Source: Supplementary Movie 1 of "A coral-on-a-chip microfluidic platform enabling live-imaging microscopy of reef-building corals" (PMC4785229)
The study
The authors develop a way to keep very small live coral samples in a microfluidic device under controlled light, temperature and flow, so that processes such as calcification, infection and bleaching can be followed under the microscope.

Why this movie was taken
It documents how a coral fragment responds to salinity stress. A small branch tip (about 5 mm) of the reef-building coral Pocillopora damicornis, cut from an aquarium colony kept at 39 p.p.t. salinity, lies in an open glass Petri dish just covered with filtered artificial seawater. Salinity rises gradually as the water evaporates. Single view through a stereomicroscope with a colour camera; no dye or fluorescent marker. The branch consists of polyps joined by a connecting tissue (coenosarc) over a mineral skeleton; symbiotic algae in the tissue are brown. One frame every 3 min over 11.5 h. No clock or scale bar in the frames.

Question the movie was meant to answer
How do the polyps and the tissue between them respond as salinity gradually rises, when, and where on the branch?

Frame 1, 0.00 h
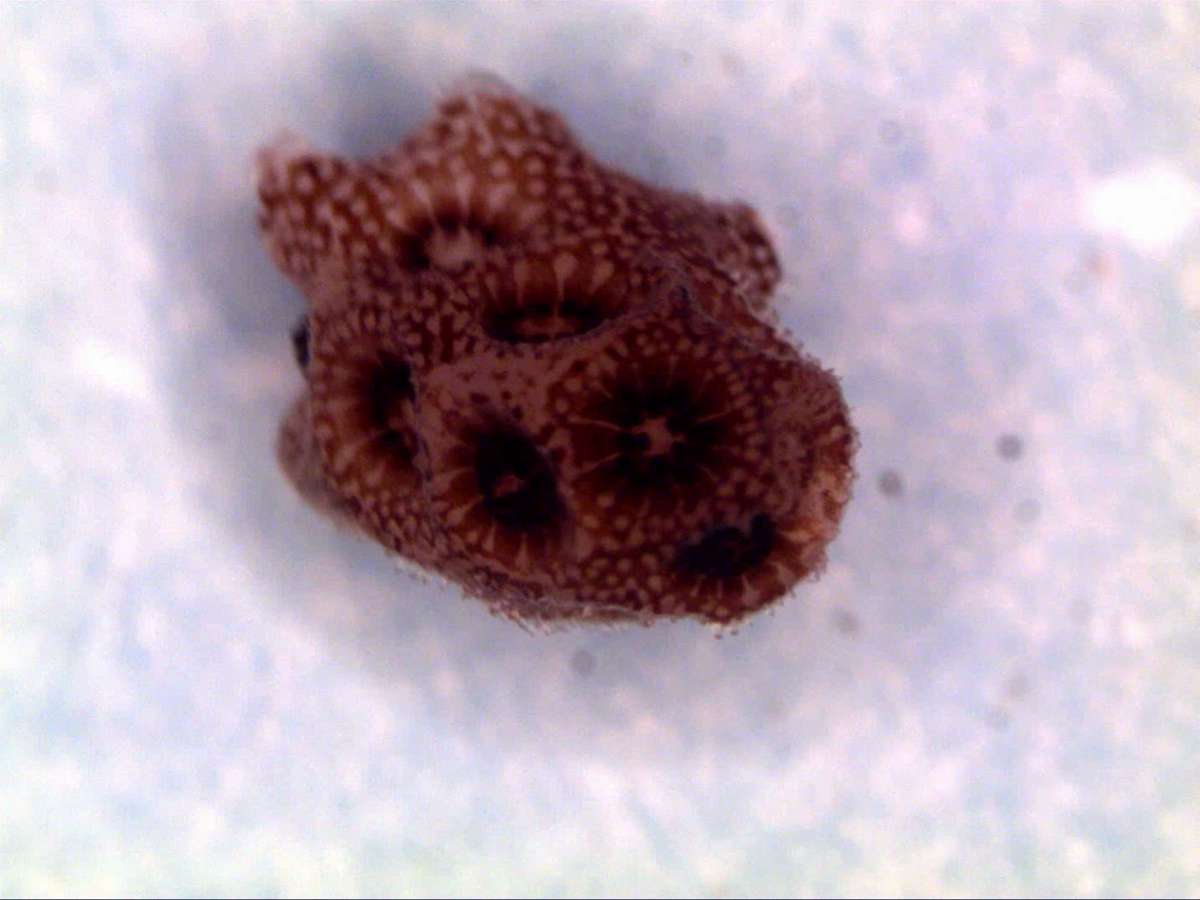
This branch tip is a small colony: polyps sit in cups of an aragonite skeleton, joined by a thin living sheet, the coenosarc, through which their gastrovascular cavities connect. Symbiotic algae in the inner cell layer (gastrodermis) colour the tissue brown and normally feed the host with photosynthate, while the cell layer facing the skeleton drives calcification. Muscle and hydrostatic pressure extend or retract each polyp, and a nerve net can spread contraction between neighbours. Corals are largely osmoconformers, so as evaporation concentrates the seawater, cells should lose water and must adjust internal solutes. The experiment tests how long polyps and coenosarc stay intact under that load, and which yields first.

At the start most tissue is densely stocked with algae, in a brown mesh around pale spots that probably mark skeletal spinules. The ridge between the central polyps is already different: it is pale with only scattered brown flecks, so its coenosarc is algae-poor or very thin before any salt builds up. The six or so visible polyps appear retracted: no tentacles project above the cups, and the most face-on one shows a pale central star, probably its oral region, with fine rays matching the radial mesenteries or septa. A dark body, probably another polyp, just shows beyond the side of the branch. Cutting and handling could explain the retraction, so it cannot yet be read as a salinity response. The ragged, paler margin may be the cut side, a plausible weak point.

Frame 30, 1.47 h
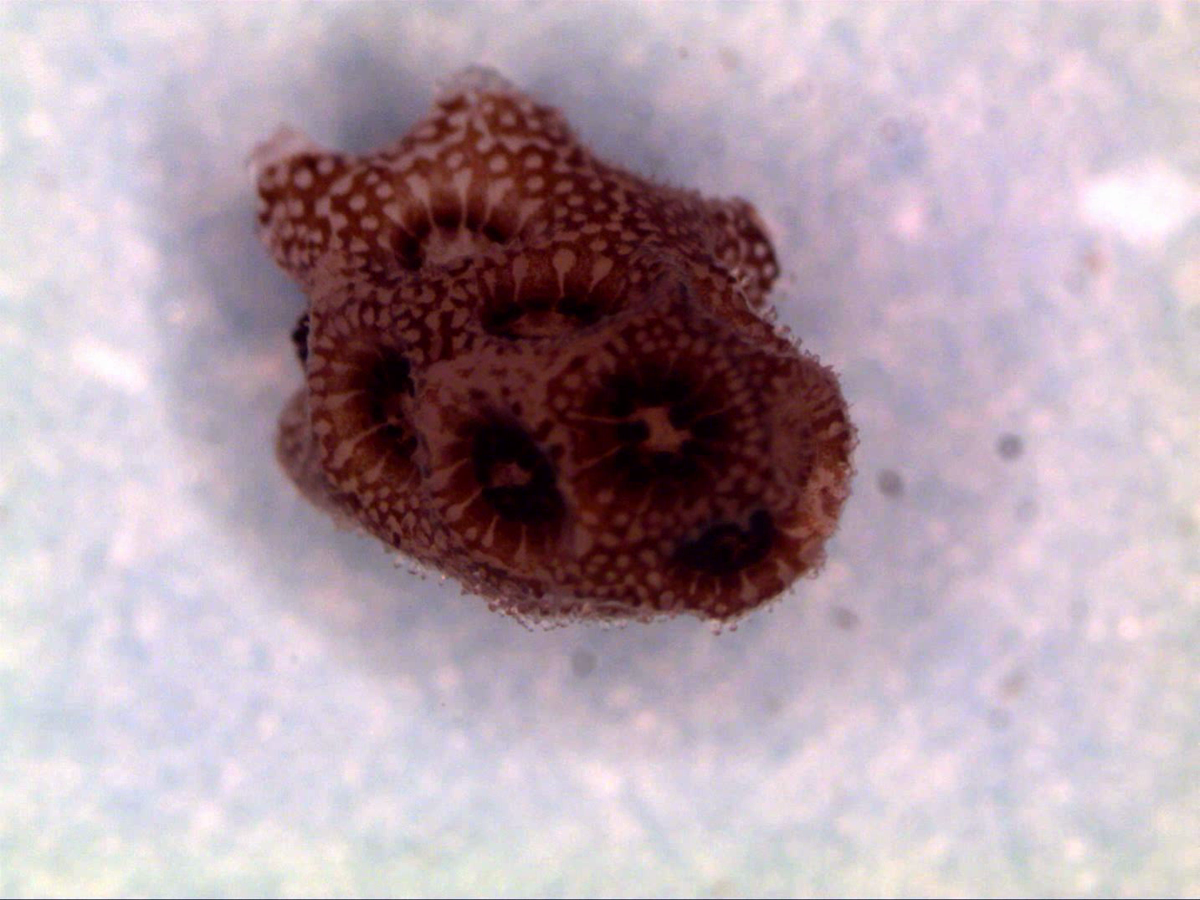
The colony is holding together while its retracted polyps move reversibly inside their cups. Coenosarc still joins every visible polyp, none has extended tentacles, and the brown stays dense, so there is no sign of bleaching or new tissue loss between polyps. Retraction lasting almost 1.5 h no longer looks like a brief reaction to handling, though it could still reflect cutting or still water rather than salt.

The clearest change is in the most face-on polyp. Its pale central star widens, with a brief dip near 0.5 h, to about four times its starting area at 1.0 h, then loses roughly a quarter of that by 1.47 h. The centre of the adjacent polyp also pales and then darkens a little over the same span. A change that reverses within half an hour fits a muscle-driven shift of the oral tissue and retracted tentacles, or a change in gastrovascular pressure, better than thinning or loss of tissue. On the upper lobes, the pale spots sharpen in one step at about 0.5 h and then hold steady, so sharper focus is a likelier cause than coenosarc tightening over the spinules. Osmotic water loss is expected by now, but nothing here shows it.

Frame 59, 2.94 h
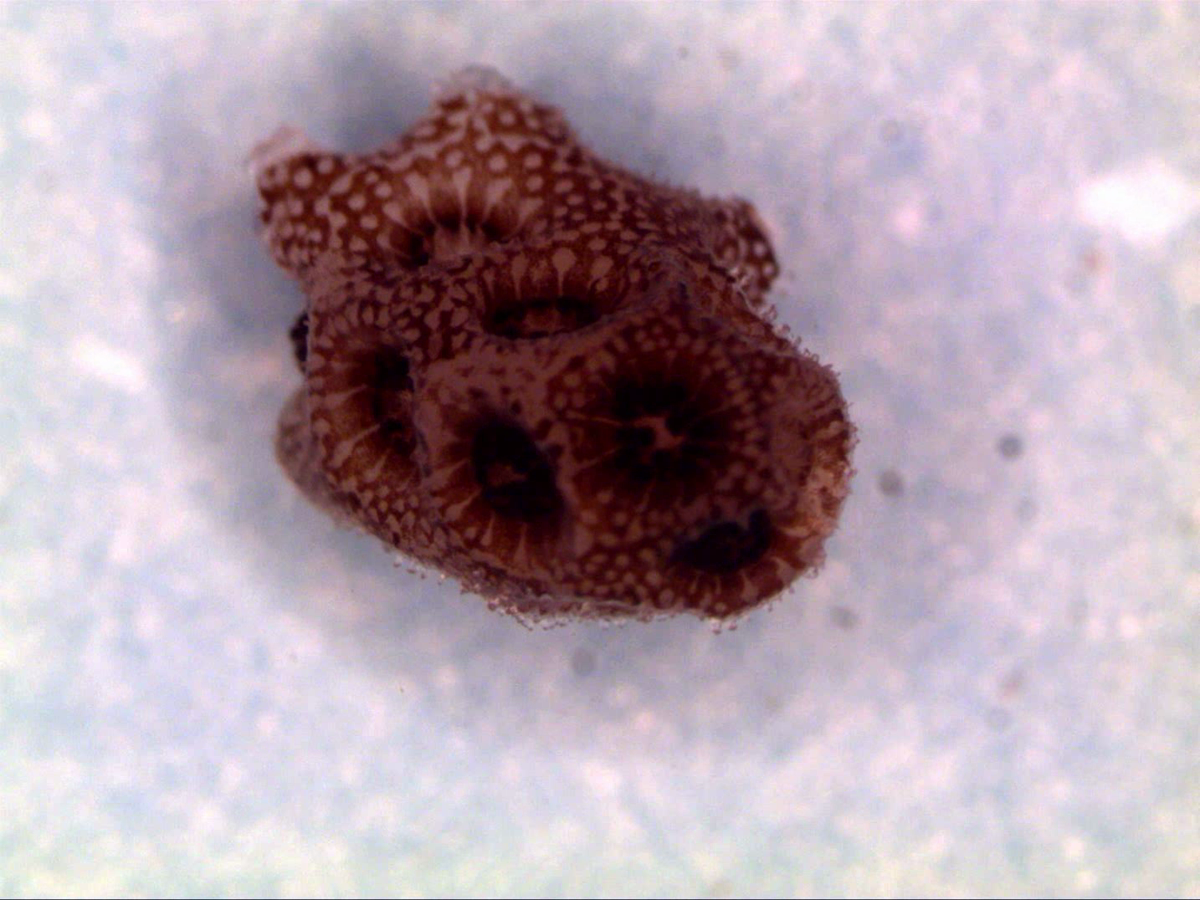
The polyps are still alive and moving within their cups, while the coenosarc between them holds. In the face-on polyp the pale central star narrows to under half by about 2.1 h, widens briefly near 2.3 h, then shrinks to thin lines by 2.94 h. The repeated reversal again favours muscle or gastrovascular pressure. The centre of the adjacent polyp darkens over the same hour and a half, but its own brief rebound comes slightly earlier. The two therefore share a slow trend without clearly matching movements, so nothing here requires a signal through the nerve net or connected cavities.

The first local tissue change appears on the inner wall of the obliquely viewed polyp's cup, where brown tissue between two pale radial marks begins to turn finely speckled after about 2.4 h. Algae there may be clumping or the tissue thinning. Elsewhere the coenosarc shows no lasting change: the brown mesh and its pale spots are stable between the cups and along the lower margin. After almost 3 h, evaporation has caused no tissue failure or bleaching between polyps. No tentacles extend, so the polyps remain withdrawn, from salt or from handling.

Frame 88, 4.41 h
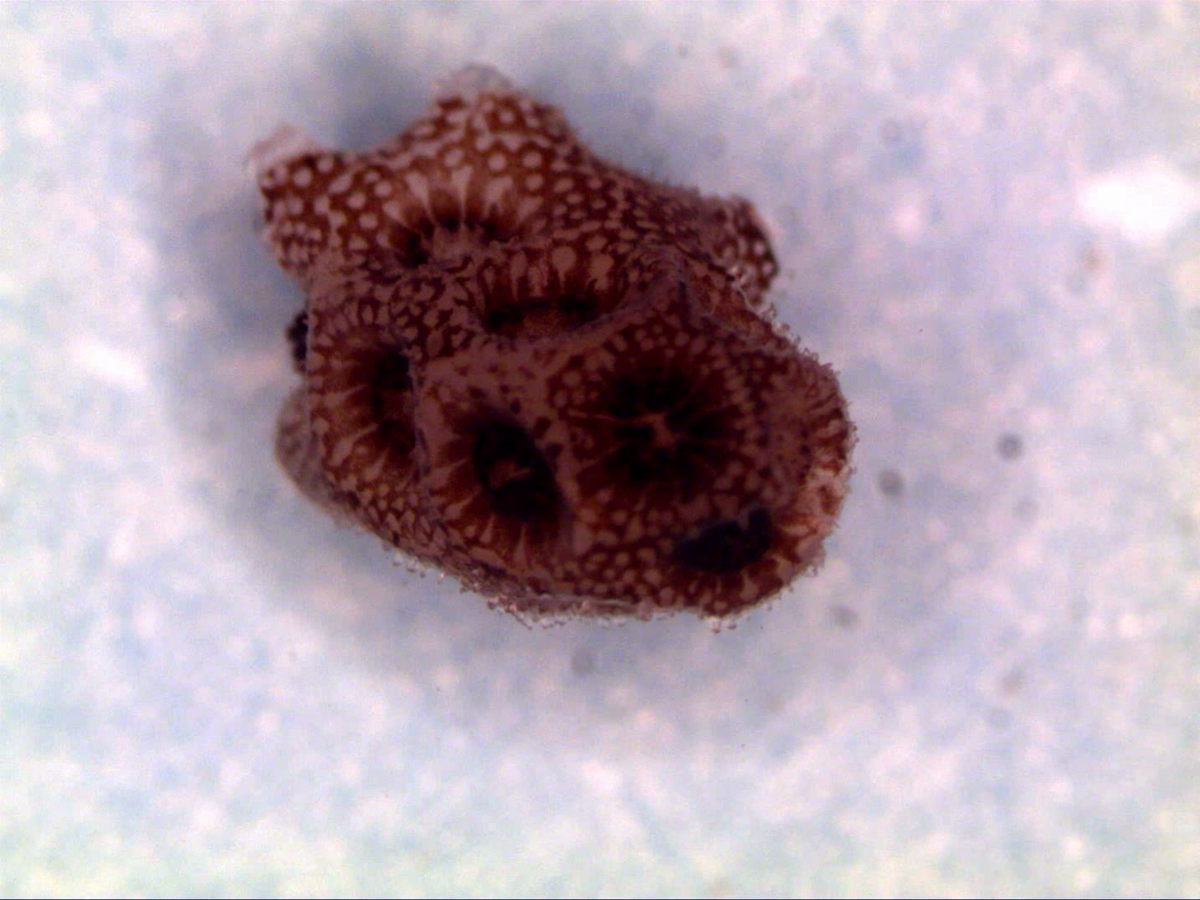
The polyps keep making small movements inside their cups, and the colony shows one slowly growing local change but no general injury. In the face-on polyp the central star widens again briefly at about 3.3 h, to only a quarter of its size at 1.0 h, then closes to thin lines by 4.41 h. The movement is still reversible, but it rides on a longer closure, so the algae-rich tissue is probably gathering over the centre of the cup. The neighbouring polyp's centre brightens near 4.1 h, when the star is dimming, so the two are not in step.

On the cup wall of the obliquely viewed polyp, the speckled patch keeps paling until the radial marks beside it begin to lose their outline, while adjoining wall tissue is unchanged. This one-way change suggests local thinning or algal clumping close to a polyp. Between 4.15 and 4.41 h the same polyp also fills more of its dark, slit-like opening with brown tissue. A slight rise of the retracted polyp, as its muscles relax or its cavity refills, would fit, but a shift of the cup lining would look similar.

Across the rest of the branch the coenosarc mesh stays in place and brown, so tissue attachment and the algal population visibly hold there through 4.4 h. Without a salinity reading, this does not give a tolerance threshold.

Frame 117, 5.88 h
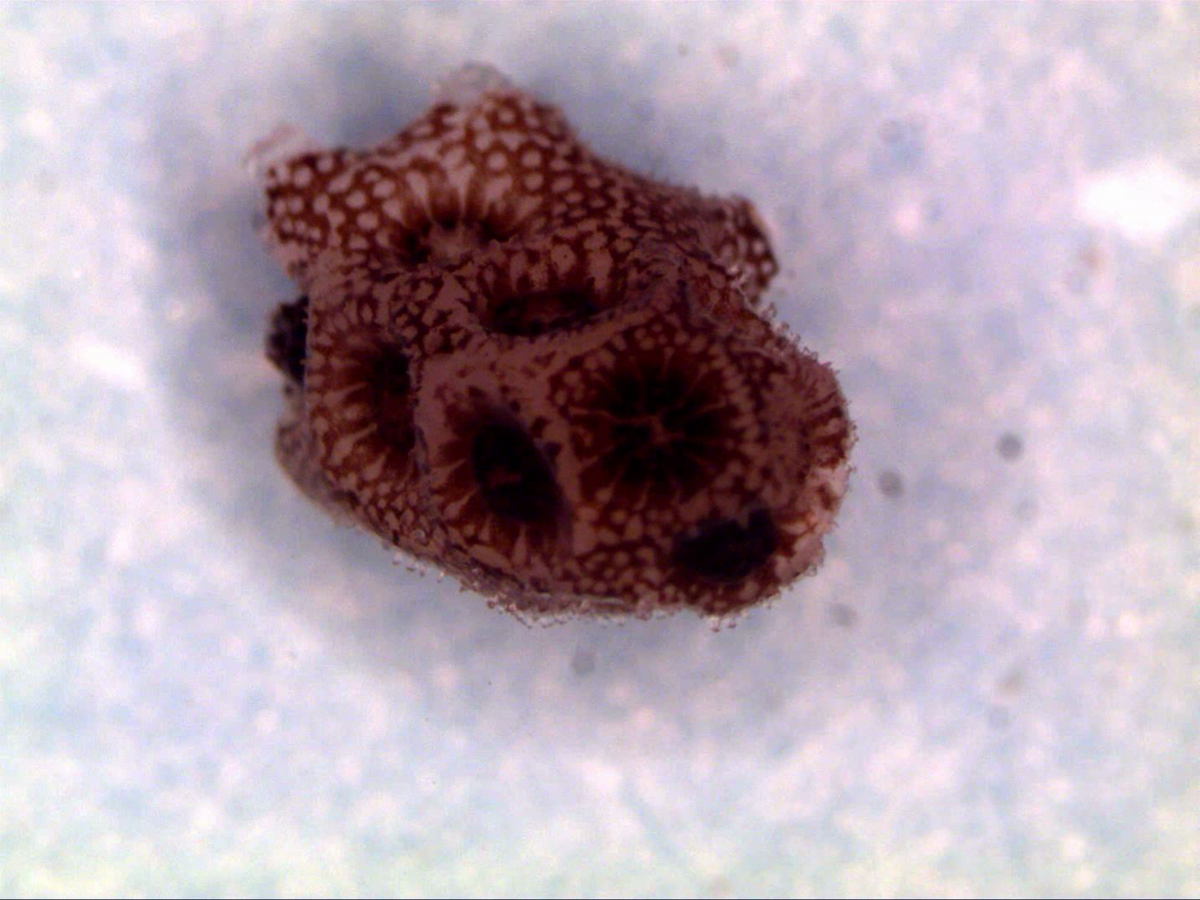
The colony's response now differs between polyps and the tissue joining them. On the side of the branch, a dark, granular body, probably a polyp densely packed with algae, pushes steadily beyond the coenosarc outline; its visible area roughly doubles between 4.6 and 5.8 h, mostly after 5.1 h. Unlike the reversible star movements, this is sustained and one-directional. The polyp may be relaxing and refilling, or losing its hold on its cup, an early step in the polyp bail-out known in stressed *Pocillopora*. No gap is visible beneath it, so I cannot say it is detaching. The dark polyp near the opposite lower margin also fills its cup more fully.

Meanwhile the coenosarc begins to open next to the obliquely viewed polyp. Beside its cup, pale spots widen and merge into one clear patch, and the pale band along its rim loses brown tissue. The neighbouring ridge, algae-poor from the start, keeps its scattered brown flecks almost unchanged. Tissue beside the cup is probably thinning or contracting toward the polyp, although loss of algae alone could look similar. The change is still local, and no bare skeleton is clearly exposed.

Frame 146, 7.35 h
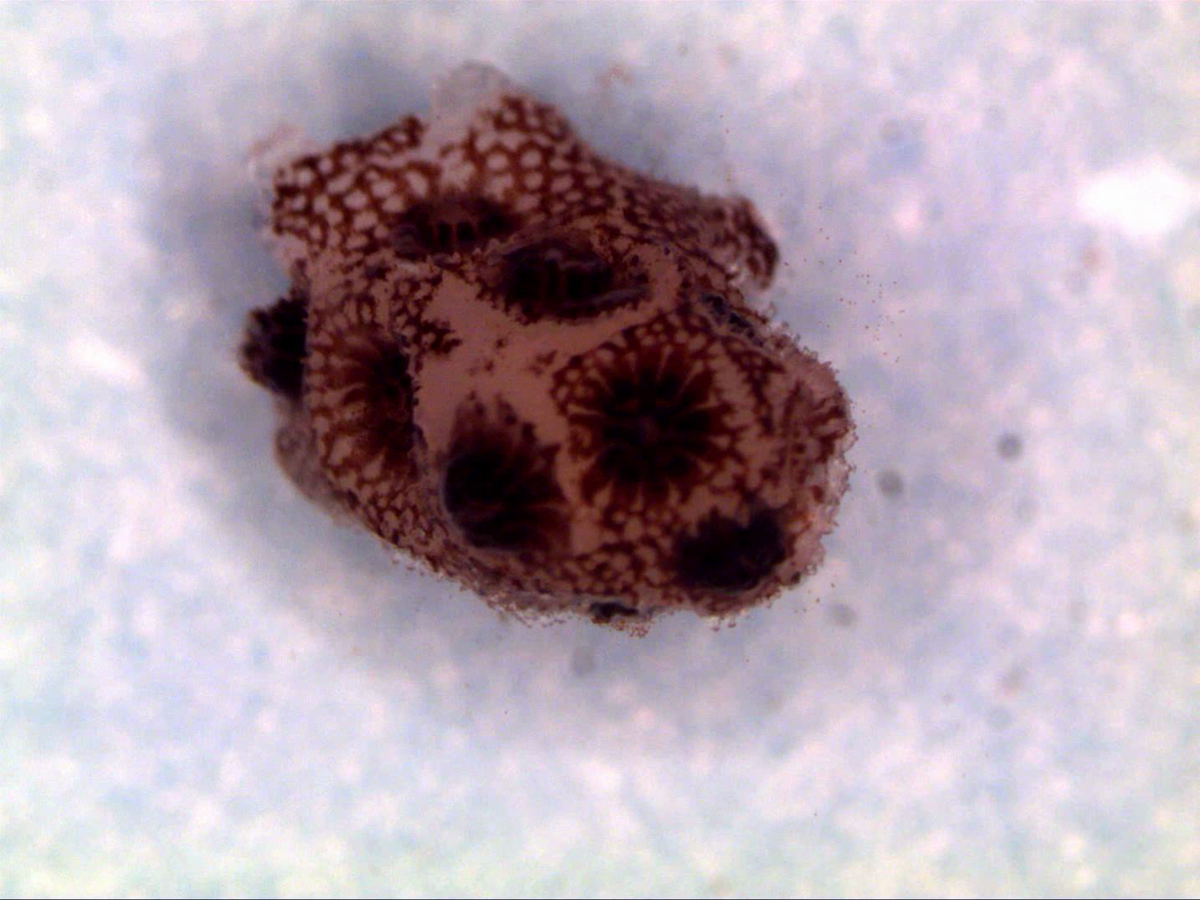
The colony is breaking up into separate polyps: the coenosarc clears from the central ridges, and the polyps round up inside their cups one after another. Between the central polyps, brown flecks disappear from about 6.3 h until a smooth, pale surface with ragged tissue edges separates them. Loss of algae alone now looks less likely, because whole patches of mesh vanish while the polyps stay dark. The coenosarc is probably tearing and shedding or contracting toward the cups, although a transparent film could still cover the skeleton.

The polyp beside the face-on one bulges into a rounded body by 6.38 h, the obliquely viewed one above follows by 6.84 h, and the uppermost mainly after 7.09 h. The side polyp pushes out further. This sequence favours early bail-out over the relaxation I offered before, with muscle contraction and weakening cell adhesion as likely drivers, but no polyp has left its cup.

The edges of the branch fail soon after. On the flank beyond the face-on polyp, the brown sheet breaks up and a dark slit opens from about 7.0 h. At the lower edge a dark body, probably another polyp, breaks through from about 7.1 h with a few brown granules below it. A gap also opens in the coenosarc near the upper tip, and fine particles, possibly shed cells or algae, drift beside the branch.

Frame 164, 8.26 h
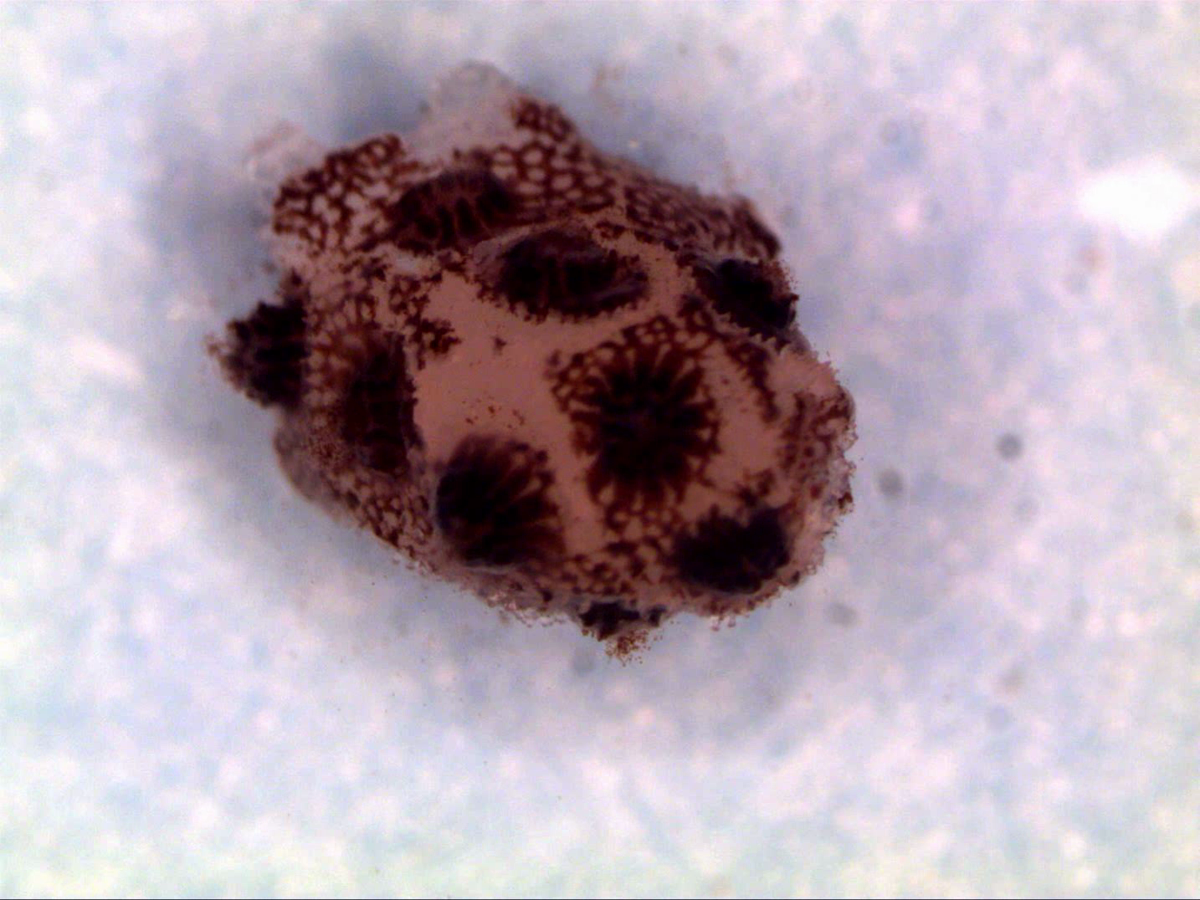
The colony is separating into individual polyps over most of its visible surface, and those on the flank and lower edge now push out through the torn coenosarc. On the flank beyond the face-on polyp, the narrow dark slit widens from about 7.4 h into a rounded, algae-rich body fringed with tissue scraps. This is probably a polyp swelling out as the coenosarc around its cup gives way. At the lower edge, the dark body more than doubles its visible area by about 7.65 h and then grows slowly, with a tassel of brown granules hanging below it, probably loosened algae-bearing tissue. The face-on polyp stays flat, but the mesh on its outer side disappears and leaves it almost isolated.

The polyp beside it draws in its trailing strands, leaving only scattered flecks, and the one on its far side becomes compact and dark by about 7.8 h. This supports contraction toward the cups, while the flecks and granules suggest that some tissue is also shed. In other *Pocillopora* work, bail-out involves apoptosis and proteolysis that dissolve the coenosarc and loosen its hold on the skeleton (reviewed in PMC8258201), which may be acting here.

The side polyp protrudes further, yet none has visibly detached. The dense pigmentation shows that polyps still hold their algae.

